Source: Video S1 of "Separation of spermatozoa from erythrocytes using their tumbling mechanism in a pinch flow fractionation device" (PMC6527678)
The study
The authors test a pinched flow fractionation chip for separating spermatozoa from red blood cells, as a model for processing testicular biopsy samples. Boar spermatozoa (about 45 µm long, head about 4 µm wide and 1 µm high) stand in for human ones. Sample and buffer enter by two inlets, join in a narrow pinched section (designed 50 µm wide, 50 µm deep), where buffer pushes the cells towards the wall on the sample side, then enter an abruptly wider broadened section (2500 µm).

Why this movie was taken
To see individual spermatozoa at the transition from the pinched section (narrow horizontal channel) to the broadened section (right). Single grey panel from a high-speed camera on a microscope; no fluorescent marker is described. Cells are carried by pressure-driven flow; experiments were at room temperature to prevent swimming. Recorded at 10,000 frames per second, played back 345 times slower; no clock is printed, and many file frames are repeats. Scale bar 50 µm.

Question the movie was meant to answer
How do individual spermatozoa behave, and what paths do they take, as they pass from the pinched to the broadened section?

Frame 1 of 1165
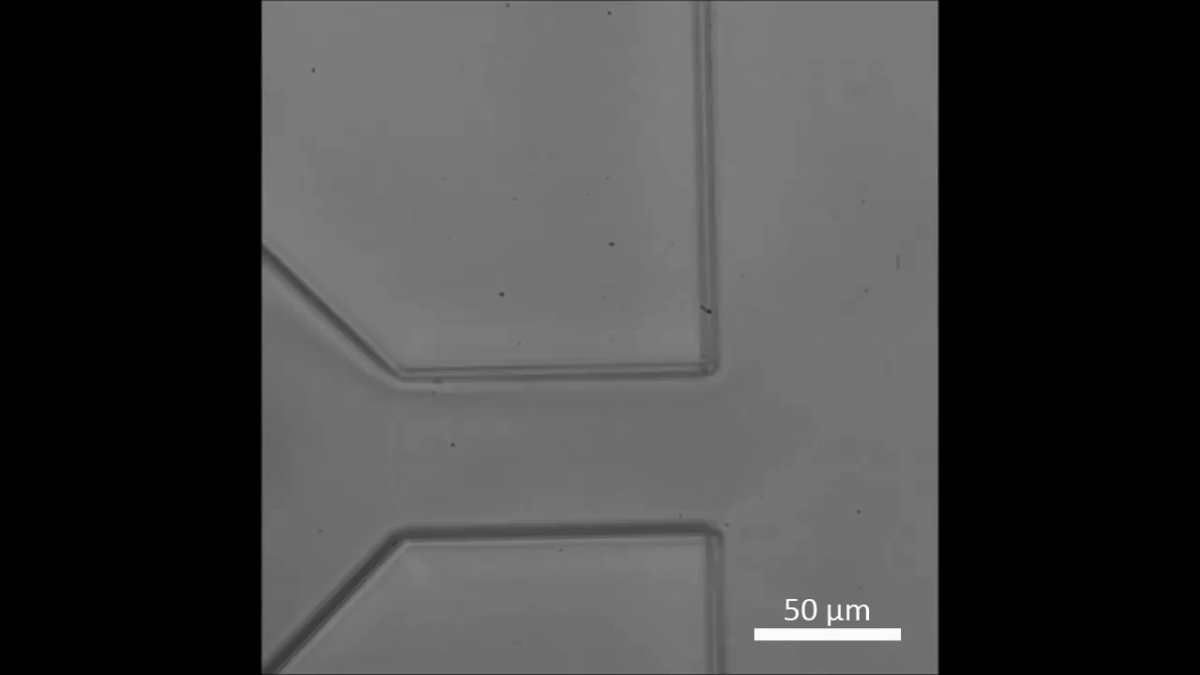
A boar spermatozoon combines a flat, paddle-like head with a long, thin flagellum, so its path through this chip depends on which dimension it presents to the wall. Kept at room temperature to prevent swimming, the cells should act as passive, flexible bodies carried by the flow. Sample and buffer streams converge through the funnel into the pinched section, where buffer should press each cell toward the sample-side wall. In pinched flow fractionation generally, a rounder or larger particle cannot bring its centre as close to the wall as a smaller one. The streamlines then fan out in the broadened section and magnify that small difference in position.

For a sperm cell, the open question is what sets its effective size: head width, head thickness or whole length. Shear would be expected to align the long cell with the flow and perhaps make it tumble, and the movie can test whether orientation, head position and tail shape change at the abrupt exit.

At this moment no spermatozoon can be identified in the funnel, the roughly 50 µm pinch or the exit. The scattered specks are smaller than a sperm head, lack tails and also lie over solid walls, so they are probably debris. Flow itself cannot be judged from one frame.

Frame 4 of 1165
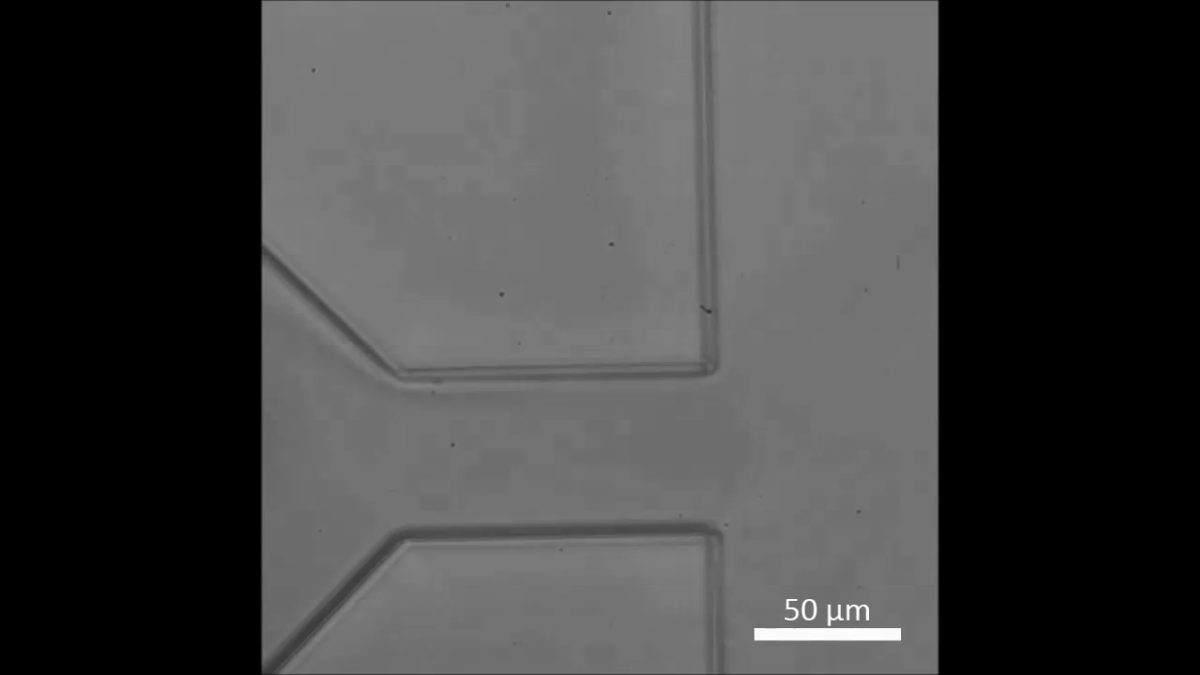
No spermatozoon enters the funnel, pinch or exit over this interval, so the cells' alignment, wall contact and tail bending remain untested. The interval spans at most a few tenths of a millisecond, and less if some of these frames are repeats, so an empty pinch probably just means a gap between widely spaced cells. Sparse cells would suit this experiment, since each sperm could then follow the flow without a neighbour disturbing its path.

The specks in the channel hold their positions just like those over the solid walls. This fits debris stuck to the chip or optics, though so short a wait is only weak support. The faint mottling in the pinch is blocky compression without a head or tail, and should not be read as a passing cell. With nothing moving to trace the stream, flow speed and direction still cannot be measured.

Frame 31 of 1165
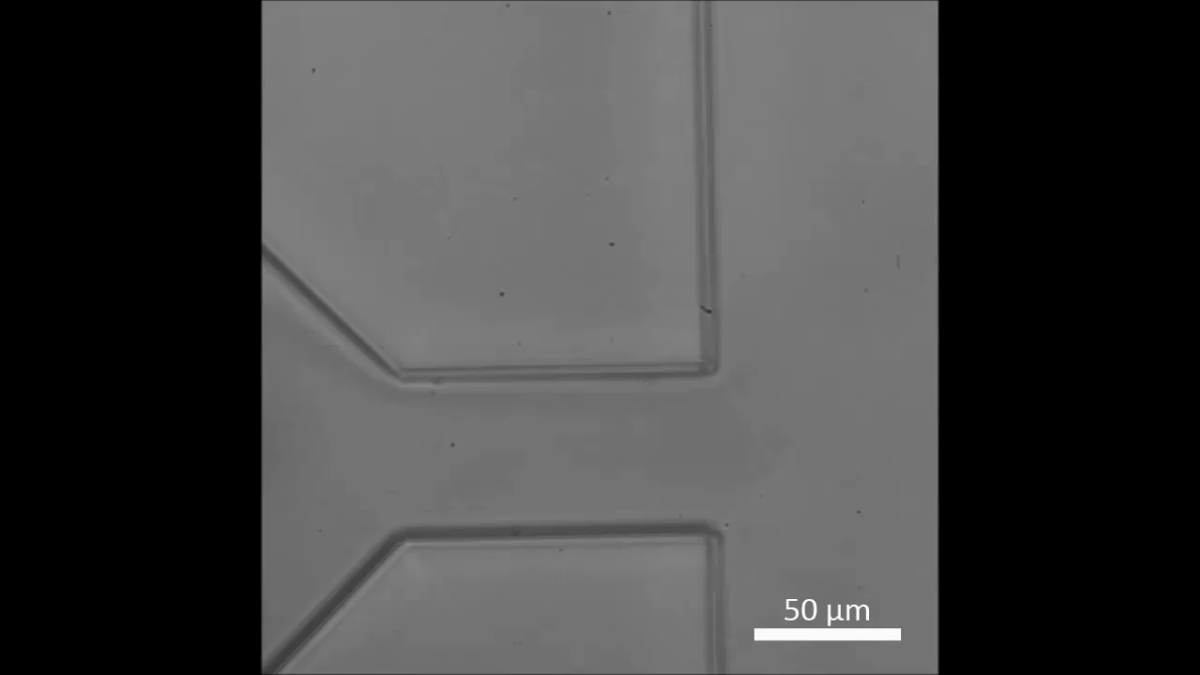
No spermatozoon can be identified with confidence in the funnel, pinch or exit, so the stream probably still carries a gap between cells. The interval lasts at most about 2.7 ms, and less given the repeated frames, so such a gap is unsurprising in a dilute suspension.

The one possible candidate is a faint dark thickening on the lower wall of the pinch, a few micrometres long and roughly the size of a sperm head. A cell pressed against that wall could look like this, with its thin tail lost in the wall's dark edge. No flagellum is visible, though, and a similarly faint speck has appeared by the upper wall, so stuck debris or compression revealing fixed detail is as likely. Only downstream movement would identify it as a cell.

The older specks have not shifted over this longer wait, which strengthens the reading that they are fixed debris and do not trace the flow.

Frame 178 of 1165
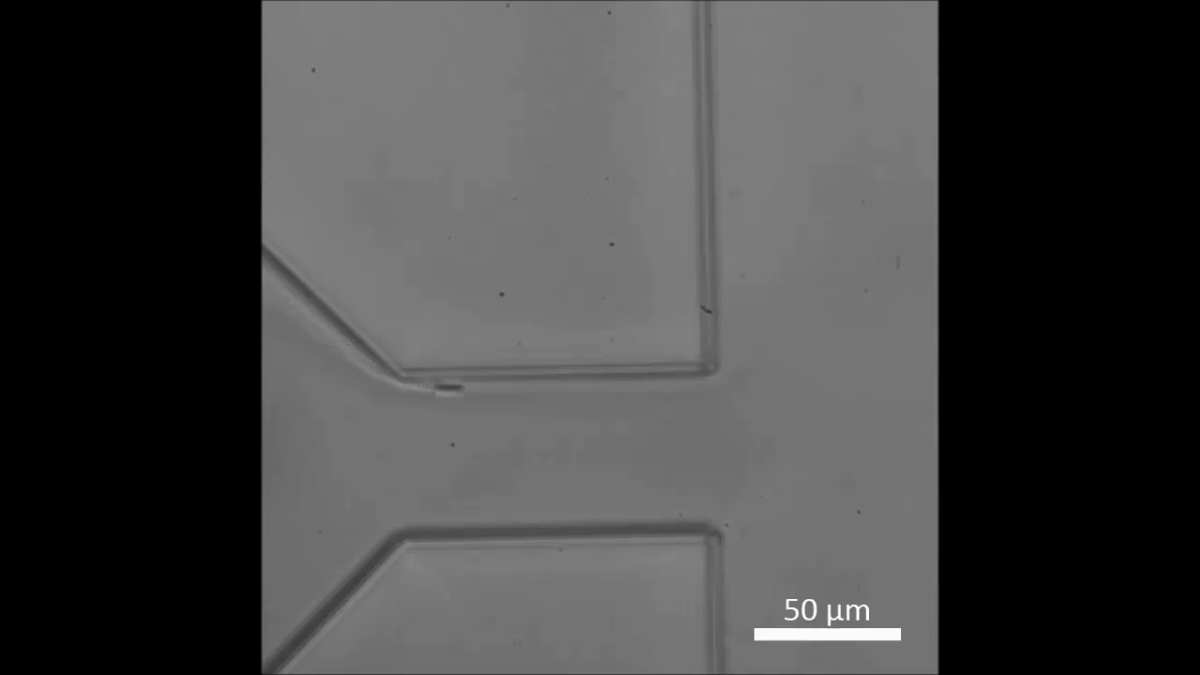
The first clear spermatozoon is carried down the funnel and into the pinched section head first, with its flagellum trailing. It hugs the upper wall, which must therefore be the sample side, as expected if buffer confines the sample there. Its head turns from oblique in the funnel to parallel with the pinch wall, lying only 2–3 µm from it, while the tail bends around the corner behind. This fits a passive, flexible cell aligned by shear and by stretching in the converging flow.

The head's pace rises from about 0.8 µm per frame in the funnel to about 2 µm per frame inside the pinch, as expected when the same flow squeezes through a narrowing channel. The head now looks thin and about 10 µm long, so it is possibly edge-on, with its flat face toward the wall.

The lower-wall thickening noted earlier was a small moving body: it slides along the buffer-side wall at a steady 1.5 µm per frame, turns the corner and is carried along that side of the broadened section. The faint speck at the sample-side wall does the same in mirror image. Both are tailless and much smaller than a sperm, so they are probably debris or cell fragments, but they show that the flow runs ahead of the first sperm and that some material escapes pinching.

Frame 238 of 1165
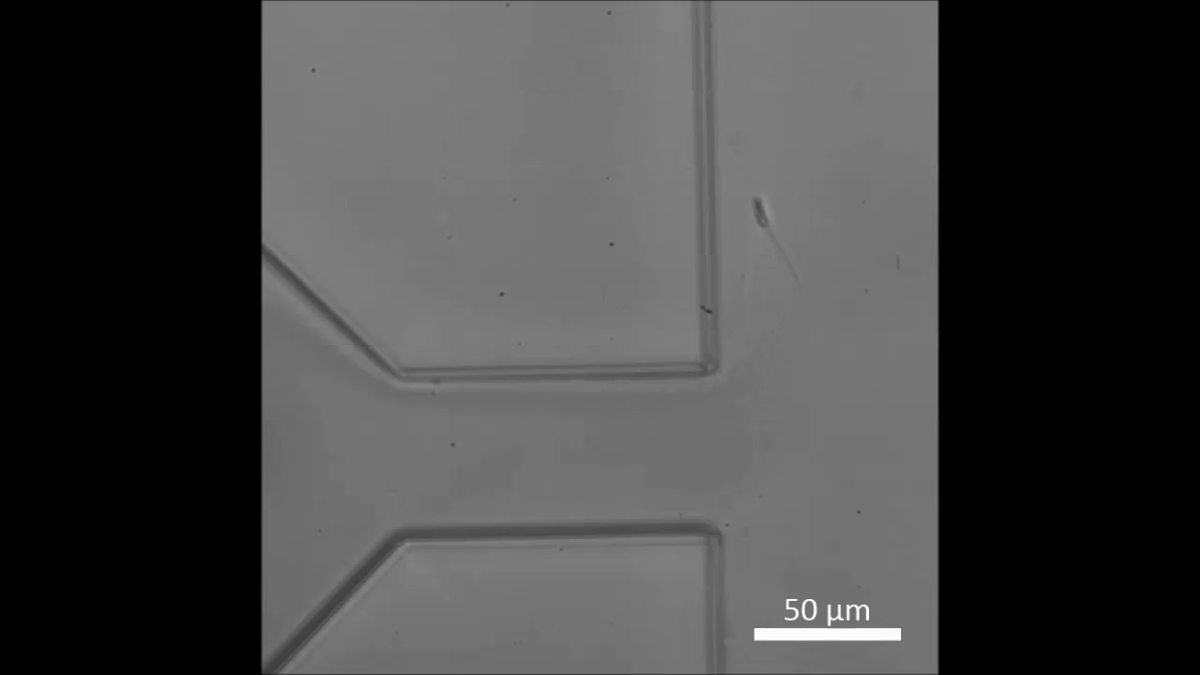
The spermatozoon leaves the pinch on the wall-hugging streamlines and is carried almost at a right angle around the upper corner, then along the side wall about 15 µm away. This is the strong deflection expected of a cell with a small effective size, here probably set by the head rather than the 45 µm length.

The cell stays head first, its flagellum following the bend. The head tilts into the pinch wall, turns through upright after the corner, and finally points back toward the side wall while the tail swings outward. Faster flow farther from the wall would rotate a passive cell in this direction, and no tail beat is evident. The head also shows its broad face just past the corner, then becomes narrow and dark, probably a roll about its long axis; this supports the earlier edge-on reading.

The final step is only about 11 µm after roughly 30 µm, consistent with flow slowing as it spreads, though repeated frames limit timing.

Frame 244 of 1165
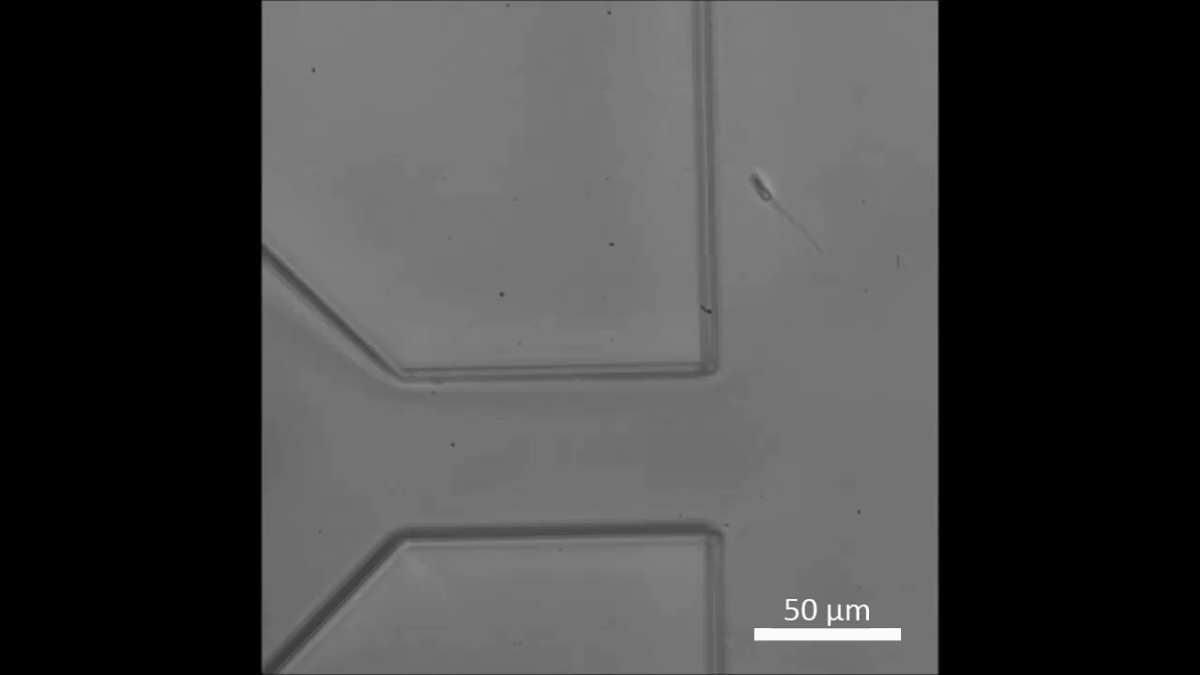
The spermatozoon keeps its lane along the side wall of the broadened section while turning, so its head path is changing far less than its orientation. The head centre travels about 9 µm, still roughly 15 µm from the wall, while the cell rotates by about 15° and the visible flagellar tip swings from about 29 to 36 µm from the wall. The tip also gains slightly on the head, as expected if it lies in faster flow. Shear, and probably the fanning streamlines, would thus swing the tail outward and start a slow tumble.

The flagellum stays nearly straight, with a slight angle where it meets the head. That says little about swimming: this interval lasts well under a millisecond, whereas a human sperm beat takes about 50 ms (about 20 Hz, PMC5680276), so a beating tail would also look frozen here. The head continues to slow to about 1 µm per frame. That it holds its lane as the tail spreads across streamlines fits, but does not prove, the head setting the effective size.

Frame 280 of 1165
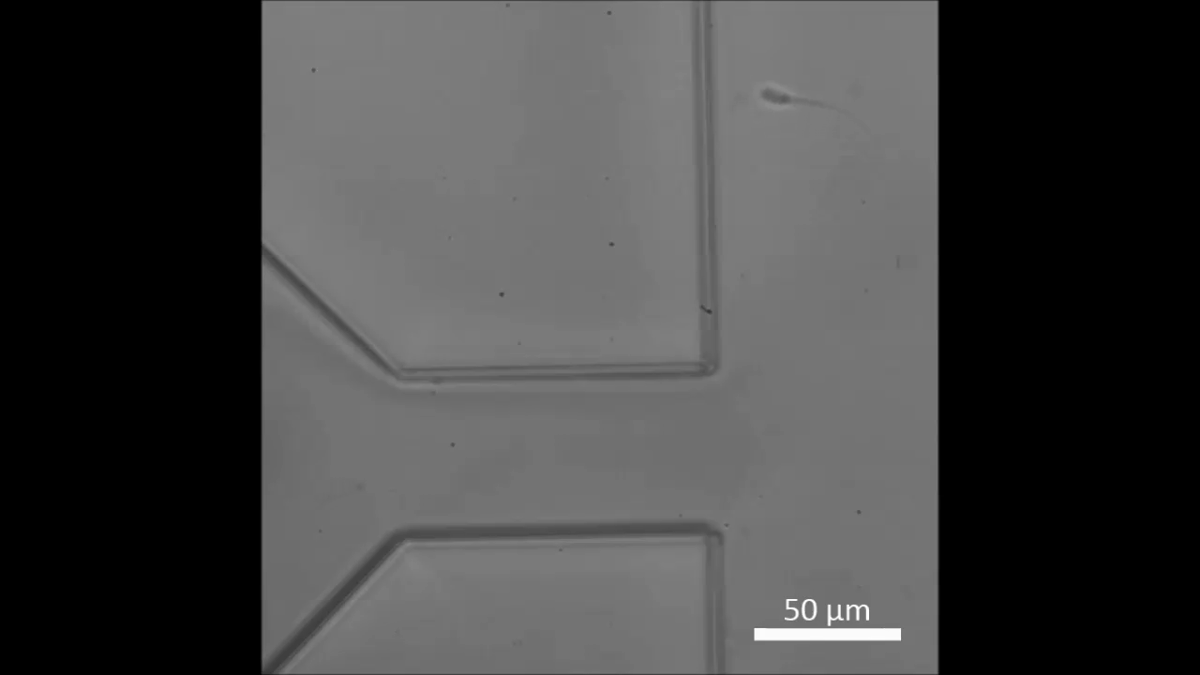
The spermatozoon keeps turning as it is carried along the side wall, and its flagellum now bends under the flow. The head swings through about 45° until it lies nearly perpendicular to the wall, while the visible tail tip moves out to about 53 µm from the wall and advances about 42 µm against the head's 31 µm. A tail pointing outward and upstream lies where wall shear compresses a filament, which probably explains why it bows, with its outer end lagging the turn. The curve grows within a few milliseconds, much faster than a sperm usually beats, so bending by the flow is the simpler reading.

The head does not hold its lane as I suggested earlier: it drifts from about 15 to 21 µm from the wall, probably following the diverging streamlines. It advances smoothly at about 0.8–1 µm per frame, so the slowing seen after the corner has nearly ended.

A small, compact body about 3 µm across enters the funnel on the buffer side. It shows no tail, so it is probably debris or a cell fragment.

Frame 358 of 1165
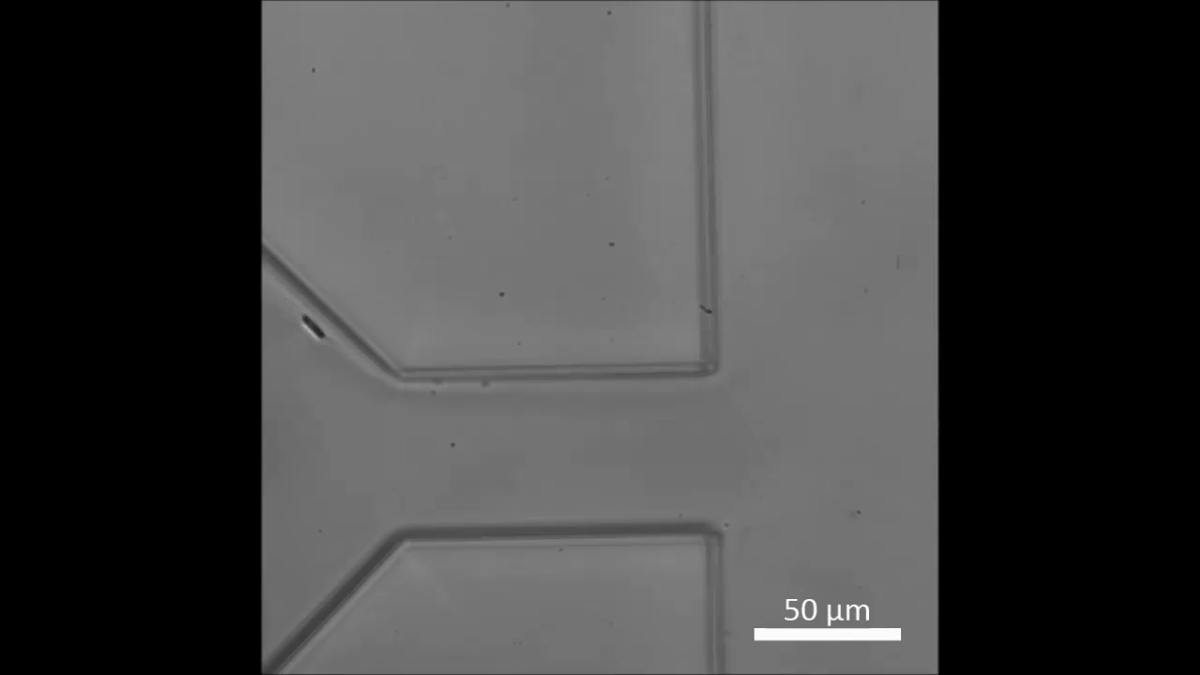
The first spermatozoon leaves the view nearly broadside to the side wall, and its turning slows to perhaps 10–15°, which weakens my suggestion of a full tumble. Simple shear should turn a broadside cell fastest, so the shear is probably fading here while the spreading flow holds the cell crosswise. Its head drifts from about 20 to nearly 30 µm from the wall, and the flagellum straightens with no visible beat.

The compact body in the funnel crosses the pinch on the buffer side of the midline and is carried into the broadened section, curving slightly toward the buffer side. It stays round, about 3 µm across and tailless, so it is not a sperm. It moves only about 3 µm per frame although it lies well away from both side walls, so it is probably near the channel floor or ceiling, where the flow is slow.

Along the sample wall, a small, apparently tailless body enters the pinch within a few micrometres of the wall, at nearly the same pace. Behind it comes a dark rod about 9 µm long, parallel to the funnel wall, probably another sperm head seen edge-on and aligned by the flow, though its flagellum is not resolved.

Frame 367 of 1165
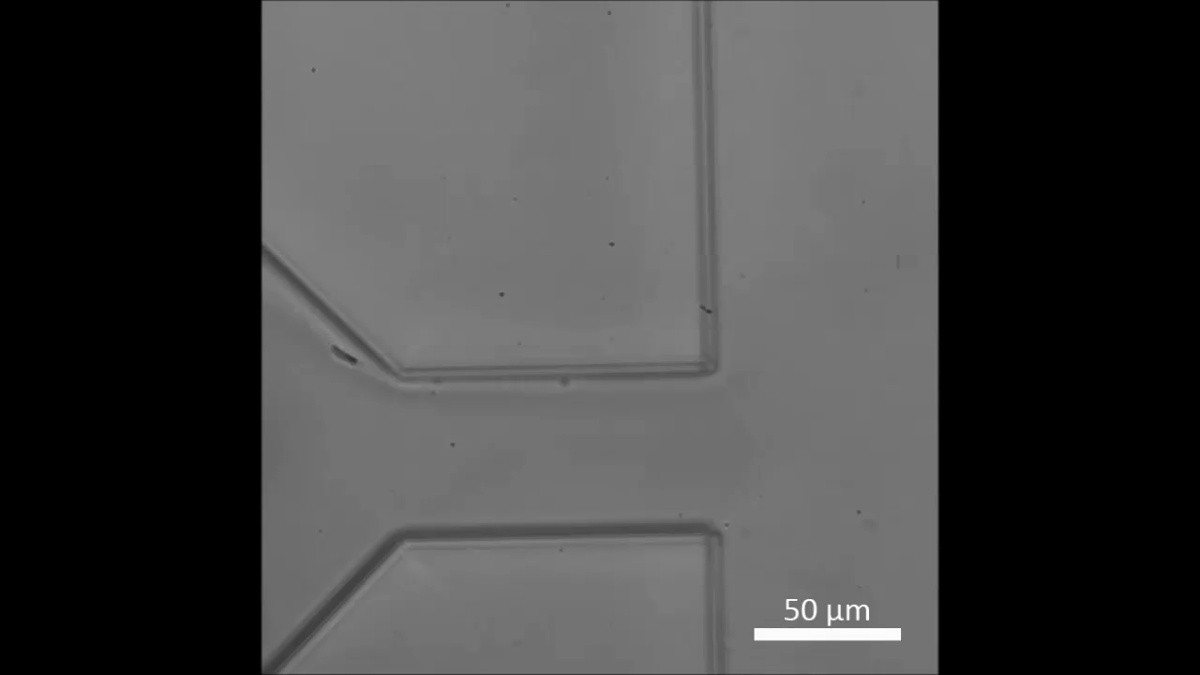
The second sperm head is carried toward the pinch along the sample-side wall and turns before it gets there. It moves about 14 µm, staying roughly 8 µm from the funnel wall, while its long axis rotates about 15° from parallel with that wall toward the pinch axis. Streamlines bending into the pinch would turn a passive body this way, and so would faster flow farther from the wall. The head now looks slightly curved, with its bright rim gone, perhaps because the flat head is rolling or tilting. No flagellum trails behind it and only a faint stub shows at its downstream end, so it is possibly travelling tail first; its identity as a sperm remains uncertain.

The small tailless body, possibly a cell fragment, covers about 27 µm along the pinch at a steady pace without leaving the wall. Moving nearly twice as far as the head fits acceleration through the narrowing.

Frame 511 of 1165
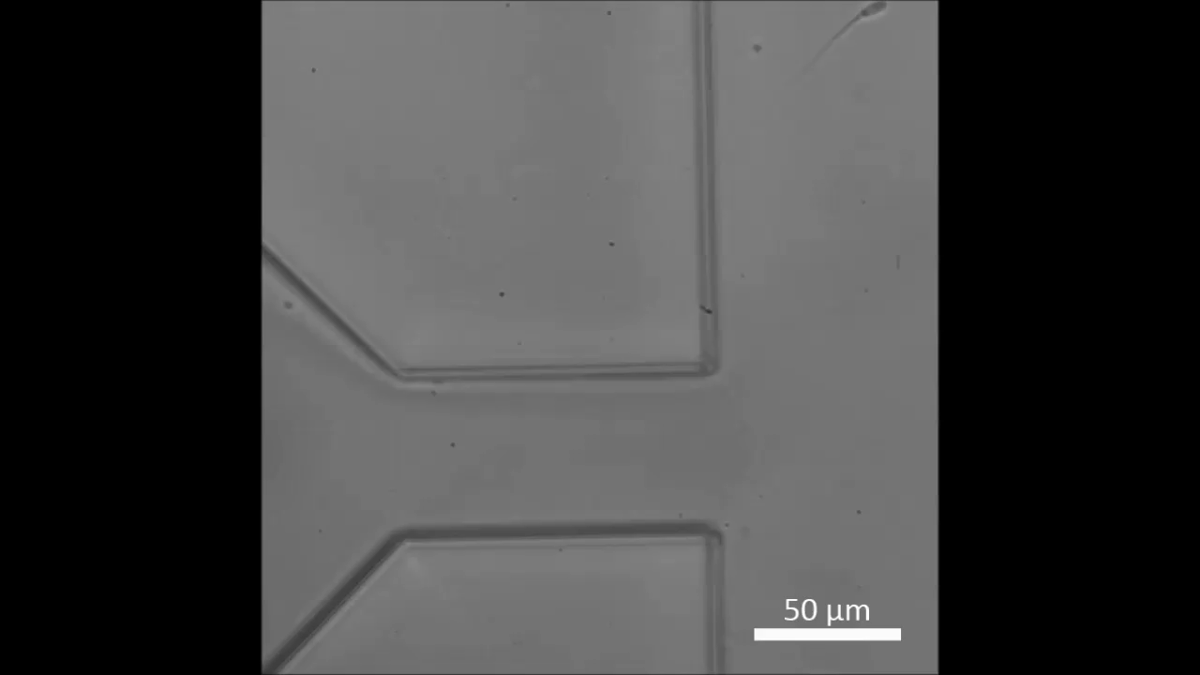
The second cell is a spermatozoon travelling tail first, and it tumbles inside the pinched section. Its edge-on head lies parallel to the sample-side wall, about 4–5 µm away, with the flagellum ahead of it and slanting toward the wall. Wall-side fluid is slower, so the head in faster flow catches up: the tail buckles into a hook, the head swings over it and rolls to show its broad face, and within about ten frames the cell leaves the pinch head first with its tail trailing. Such a hook is what compression by shear should do to a flexible filament.

During the tumble the head moves to about 8–9 µm from the wall and its pace rises from about 2.5 to 6.5 µm per frame. It therefore exits on outer streamlines, and its lane spreads from about 25 to 52 µm from the side wall, nearly twice that of the first, head-first sperm. The tumble is the likely cause. Once outside, it slows to about 1 µm per frame and settles at roughly 30° from perpendicular to the wall, head outward and tail wallward. Wall shear stretches a filament in that orientation, probably why the tail straightens.

The small tailless body stays closer, only about 15 µm from the wall, and is overtaken, showing slower flow there. Another such body now approaches along the sample-side funnel wall.

